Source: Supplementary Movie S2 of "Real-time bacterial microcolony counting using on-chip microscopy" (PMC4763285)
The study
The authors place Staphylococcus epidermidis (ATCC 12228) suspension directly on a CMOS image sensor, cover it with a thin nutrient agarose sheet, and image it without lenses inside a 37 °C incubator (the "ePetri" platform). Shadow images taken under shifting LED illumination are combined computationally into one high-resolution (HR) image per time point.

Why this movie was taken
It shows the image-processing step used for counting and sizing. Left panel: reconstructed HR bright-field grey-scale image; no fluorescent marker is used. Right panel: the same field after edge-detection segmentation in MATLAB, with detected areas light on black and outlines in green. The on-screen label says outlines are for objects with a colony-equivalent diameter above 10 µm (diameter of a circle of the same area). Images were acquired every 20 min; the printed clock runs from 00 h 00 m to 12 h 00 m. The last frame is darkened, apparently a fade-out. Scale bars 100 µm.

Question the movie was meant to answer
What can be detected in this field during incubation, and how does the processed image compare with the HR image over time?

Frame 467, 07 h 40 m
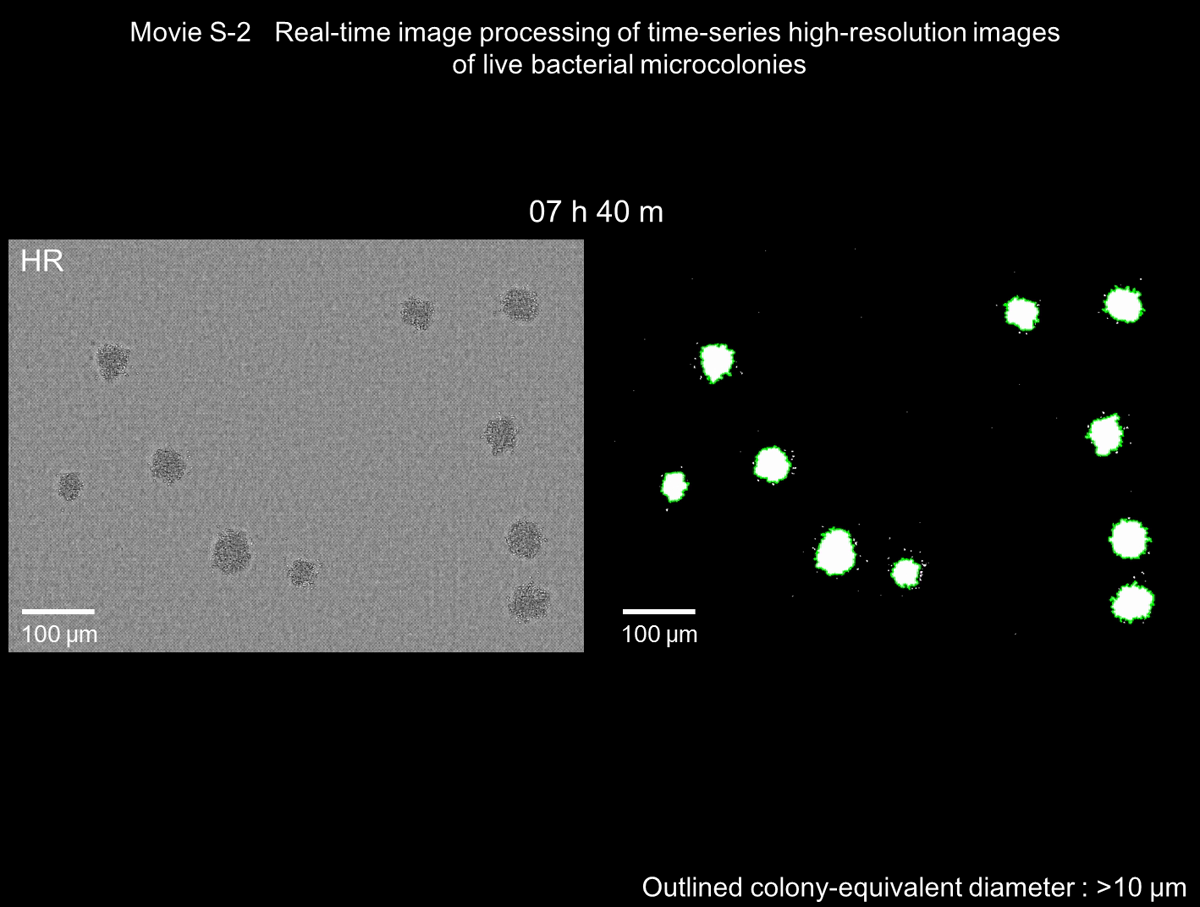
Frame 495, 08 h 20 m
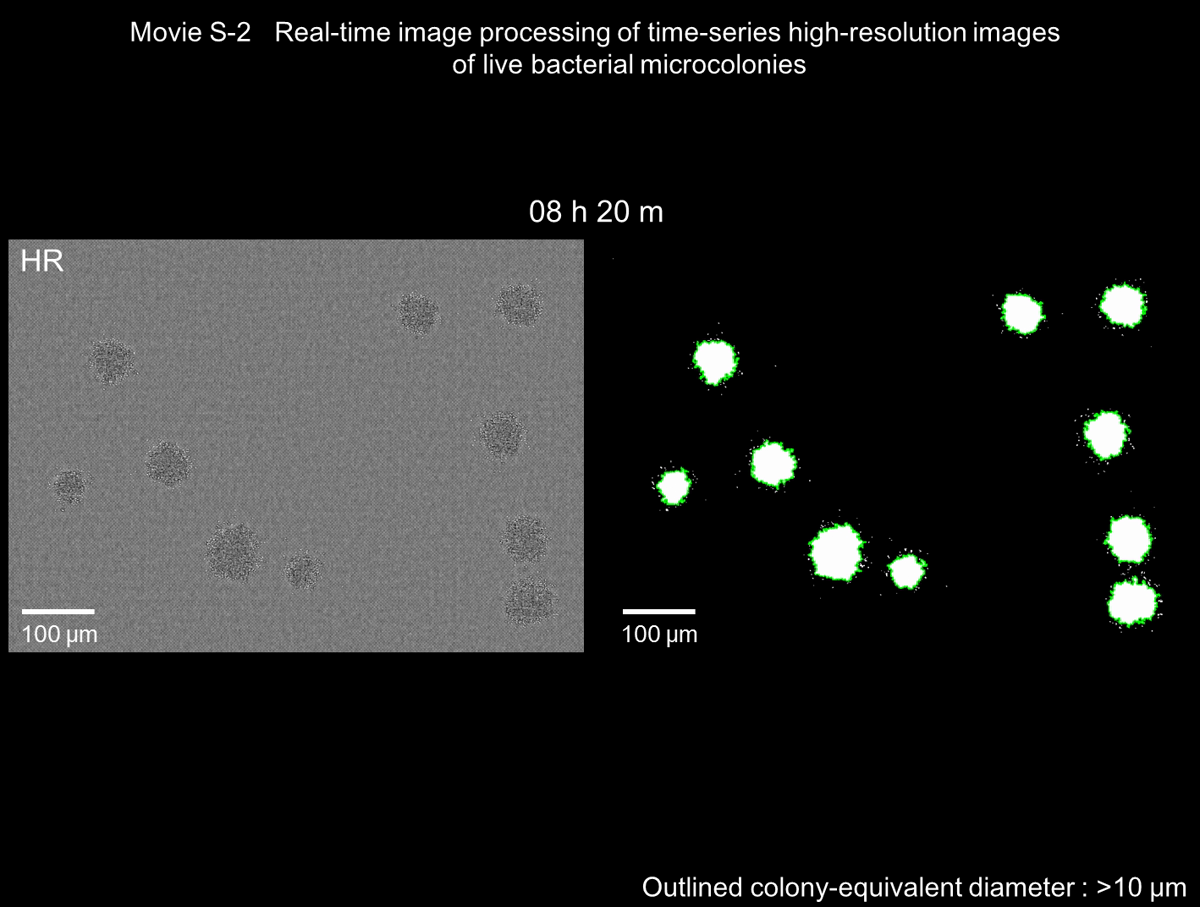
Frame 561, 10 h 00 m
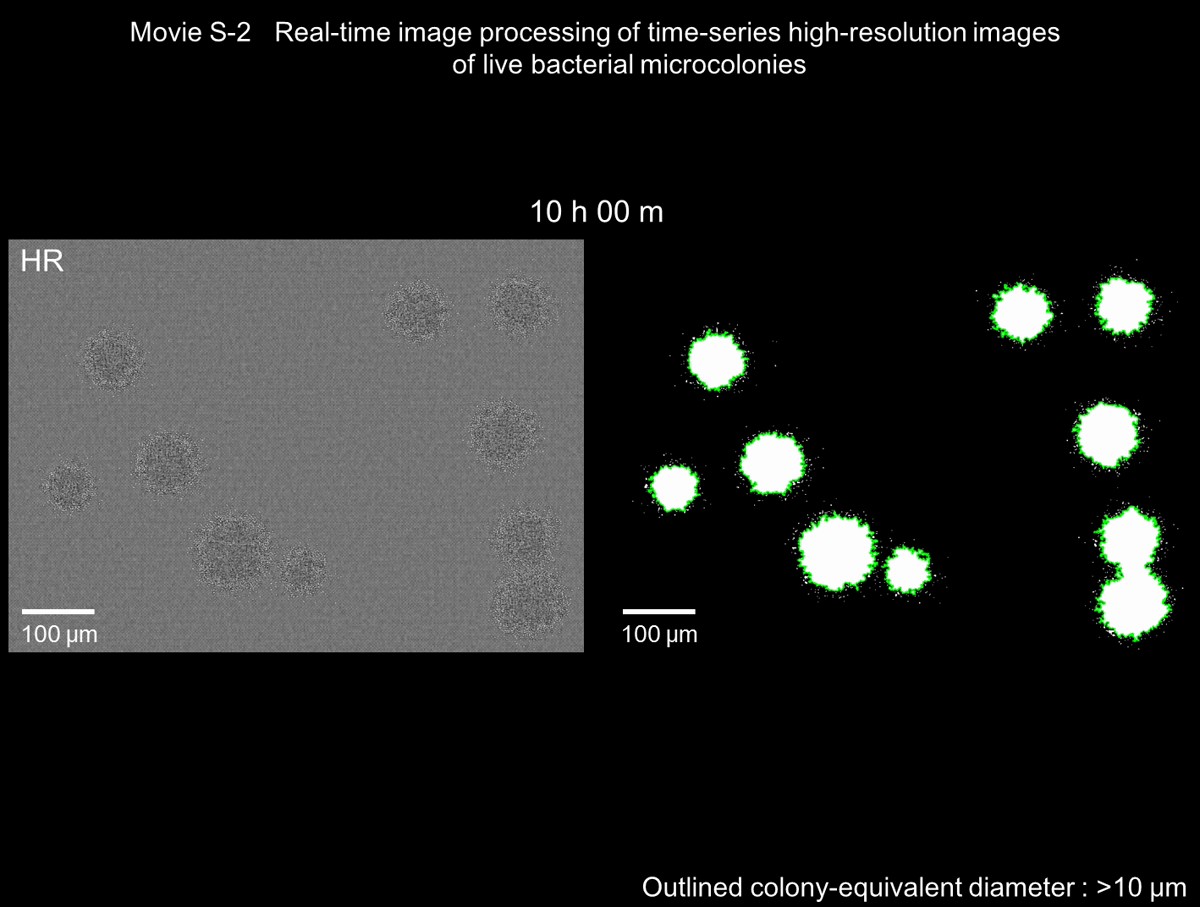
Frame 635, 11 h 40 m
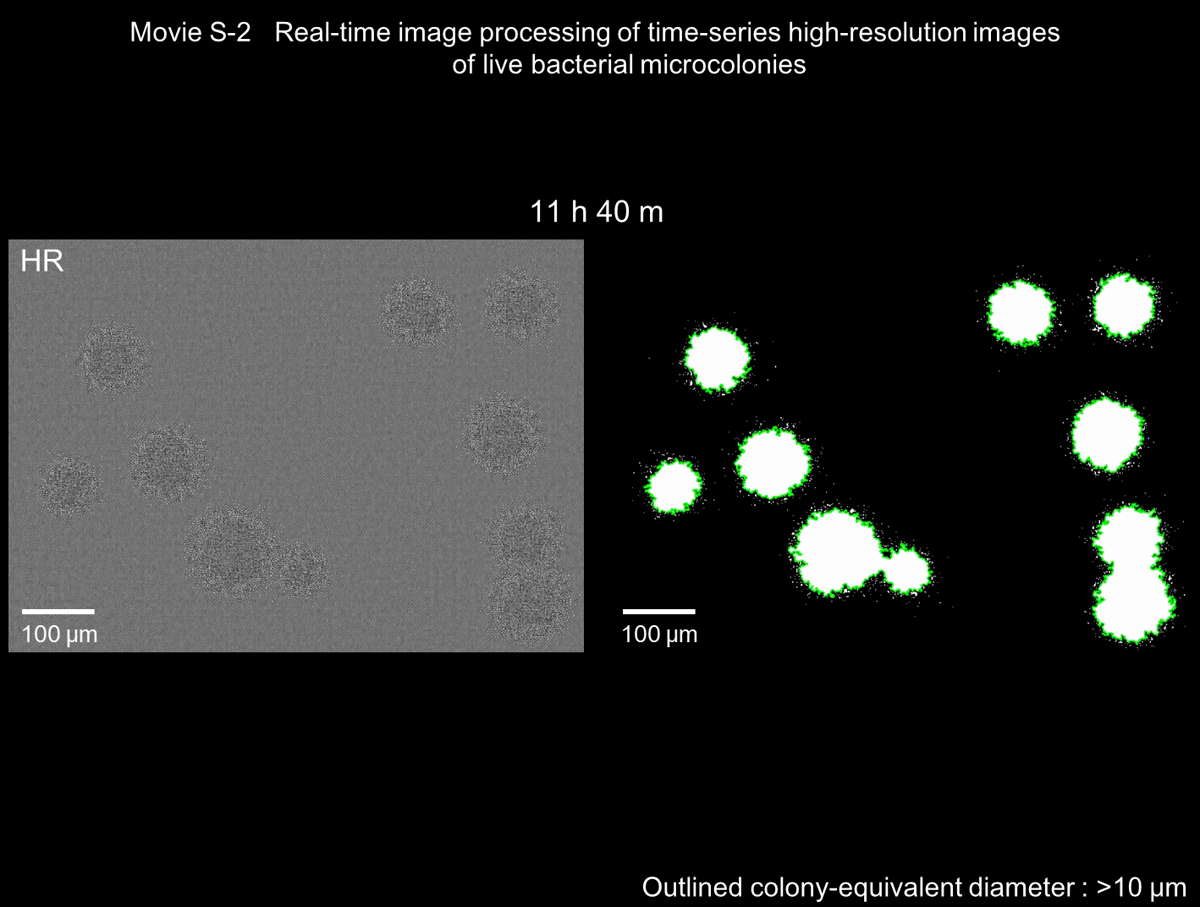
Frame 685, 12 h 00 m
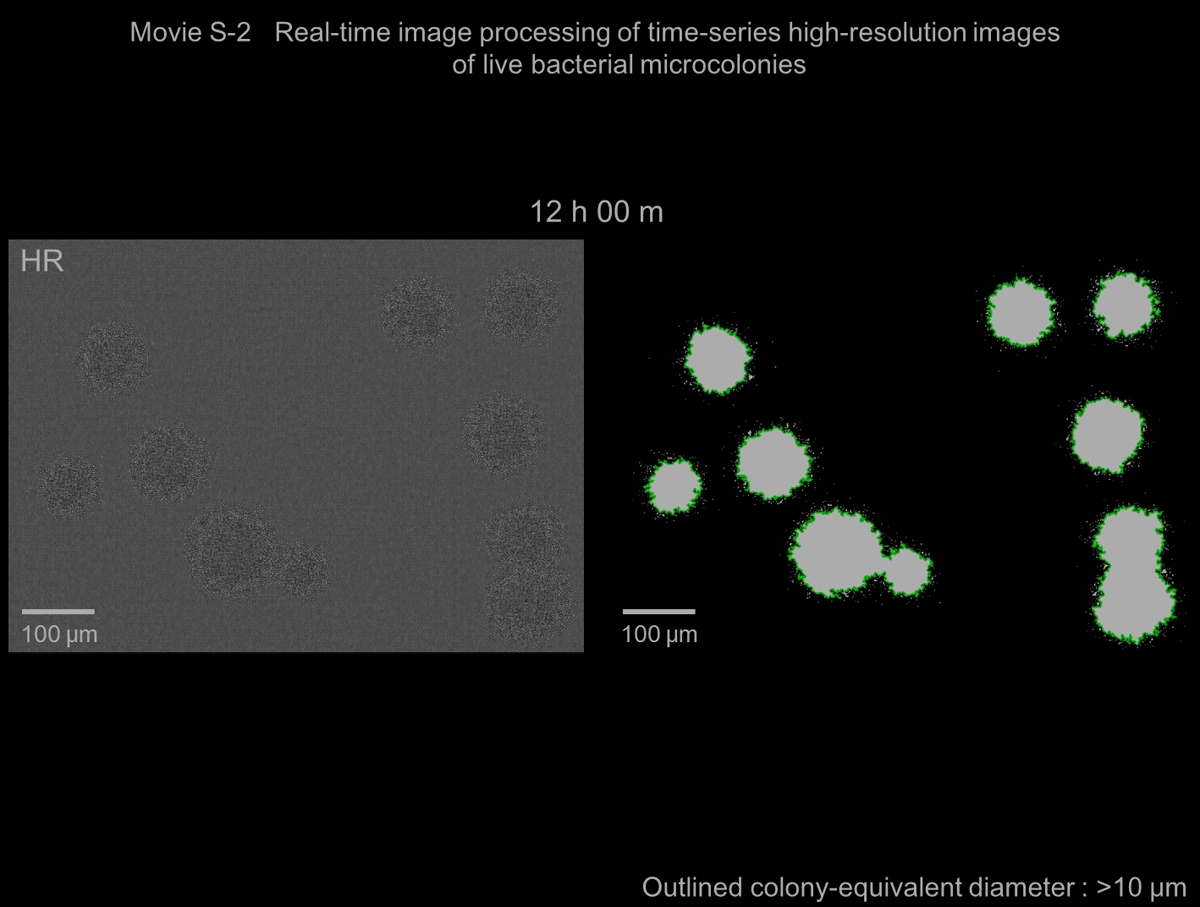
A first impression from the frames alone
Colonies of very different size share nearly the same relative growth and slow at the same clock time. From 08 h 20 m to 10 h 00 m my width estimates rise about 1.4-fold in typical colonies (55-60 to 75-85 µm), about 1.4-fold in the isolated small one (44 to 62 µm) and about 1.35-fold in the largest (about 78 to 105 µm). From 10 h 00 m to 11 h 40 m the isolated small colony and the largest both rise only about 1.11- to 1.13-fold, and most others about 1.1- to 1.2-fold. If a fixed-speed rim drove growth, small and large colonies should gain the same absolute width. If each colony exhausted its own interior or stacked at a critical size, large colonies should slow earlier. The near-common factor, falling with clock time, instead suggests a cue shared across the field (nutrient, oxygen or acid in the thin sheet) acting on all cells, or a field-wide change in segmentation. This weakens my earlier rim-driven reading. It would also mean early size ranks mainly record lag or founder number.

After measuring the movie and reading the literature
Big and small colonies slow down together
In one small culture field, ten of ten bacterial colonies differing 1.6-fold in width widened by similar percentages and then all slowed at about the same time, perhaps because they share one small piece of nutrient gel, though that cause was not tested.

Why the colonies slow cannot be settled from these movies: nothing was varied, all cells were placed together, and thickness was not recorded. What can be tested is whether slowing follows colony size or the clock.

I measured ten colonies at every image. Between 08:20 and 10:00, colonies 48-78 µm wide widened 1.37-fold on average, ten of ten within 10% of that; between 10:00 and 11:40 they widened 1.10-fold, nine of ten within 5%, and ten of ten grew by a smaller factor than before. Absolute gains rose with size, so a rim of one fixed speed is rejected until 10:00; later it cannot be. From 8 to 10 h the clock accounts for 81% of variation in relative rate, size for 29%. Colonies halved their rate between 8.96 and 9.71 h at widths from 57 to 102 µm. Under other settings six to nine of ten fall within half an hour of the median. One small colony beside the largest stalls, an exception that suggests local competition.

Imaging contributes. Background texture halves between 7 and 9 h and the outlines miss loose outer cells late on. Two background-normalised measures of the raw image keep the slowing, 1.42 to 1.14 and 1.37 to 1.11. A single fixed threshold keeps it in ten of ten but weakly, 1.22 to 1.09, and two colonies hardly slow; early background contaminates that measure. In Movie S1 two of two colonies slow over the same hours, perhaps on the same chip.

The leading explanation, at about one in two, is a limit shared through the gel. A 4 mm by 1 mm sheet would reach some 10^8-10^9 cells per mL, if colonies are 3-10 µm thick. The chief rival is colony age. Late starters did not clearly slow later, but once the stalled colony is left out the outline-based errors are wide enough that age remains possible. Nutrient, oxygen and acid cannot be told apart.

The paper's Fig. 4a already bends over and its spreads scale with the mean, though the text reports only monotonic increase. ColTapp describes density-dependent saturation of S. aureus colonies, and E. coli in soft agar slows by shared glucose use. This is a small new case of a known kind. Founding colonies at staggered times, or changing colony number and gel thickness, would decide between clock and age.

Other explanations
1. Common colony age or stage (stacking, mechanics) in synchronously founded colonies. For: relative area growth falls from 5 h; authors say centres thicken and leave focus; with the stalled colony dropped, mask age slopes are 0.18-0.40 with wide errors. Against: raw-texture slopes near zero; only two late starters, one beside the largest. 27%.
2. Image or segmentation change across the field. For: background texture SD fell 15.7 to 7.7 between 7 and 9 h; mask mean 95.5 against raw 106.6 µm at 12 h; fixed threshold leaves only 1.22 to 1.09. Against: two background-normalised raw measures and Movie S1 still slow. 13% as main cause; a certain contributor.
3. Fixed-speed rim. Against: slopes 1.04±0.13 and 1.05±0.08 against 0.58 and 0.72. For: not excluded after 10 h (1.14±0.14 against 0.90; rms 0.031 against 0.029 in the six non-merging colonies). 4%.
4. Slowing at a critical size. Against: half-slowing diameters 57-102 µm. 3%.
5. Local neighbour competition as main cause. Against: nearest-neighbour and crowding rank correlations within ±0.25, in 10 colonies and blind to neighbours outside the field. For: 1 of 10, the small colony 101 µm from the largest, stalls. 3%.

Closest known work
Nearest: PMC7528005 (ColTapp, passages opened). S. aureus colonies grow exponentially, then linearly, then saturate as nutrient runs short or by-products build up, depending on plate density and neighbours. Same: density-linked slowing in a staphylococcus. Differs: mm-scale colonies over days, colonies of a dense plate saturating at different times. Left as new: only that ten S. epidermidis microcolonies under a thin sheet slow nearly together, with no clear size-independent rim phase first.
PMC5549765 (passages opened): E. coli in soft agar slows gradually to stationary phase as shared glucose is used; population counts, embedded colonies.
PMC8051089 (passages opened): final E. coli colony size follows Voronoi area; endpoint only.
PMC5378366 (passages opened): lensless imaging, S. epidermidis maximum specific area growth 0.806±0.055; similar to the 0.65-0.8/h here at 5.7-7.3 h; synchronous slowing not treated in passages read.
PMC6411370, PMC12106844 (abstracts only): linear, mechanically set radial expansion in E. coli.

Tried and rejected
First segmentation clipped the panel top and first registration failed (correlation -0.03); redone (registration 0.90). Crowding against growth: no relation. Single fixed texture threshold: slowing kept in 10 of 10 but weak, early sizes contaminated by background. Early rank as a record of lag or founder number: rank correlation with 10 h size 0.87 at 5 h, 0.50 at 6 h, 0.79 at 7 h, so noisy; founder number is not visible in Movie S2, and Movie S1 offers one singlet-doublet pair, the doublet staying larger. Searches found no direct report of simultaneous slowing in microcolonies. Needed but impossible here: staggered founding, altered density or gel, thickness.

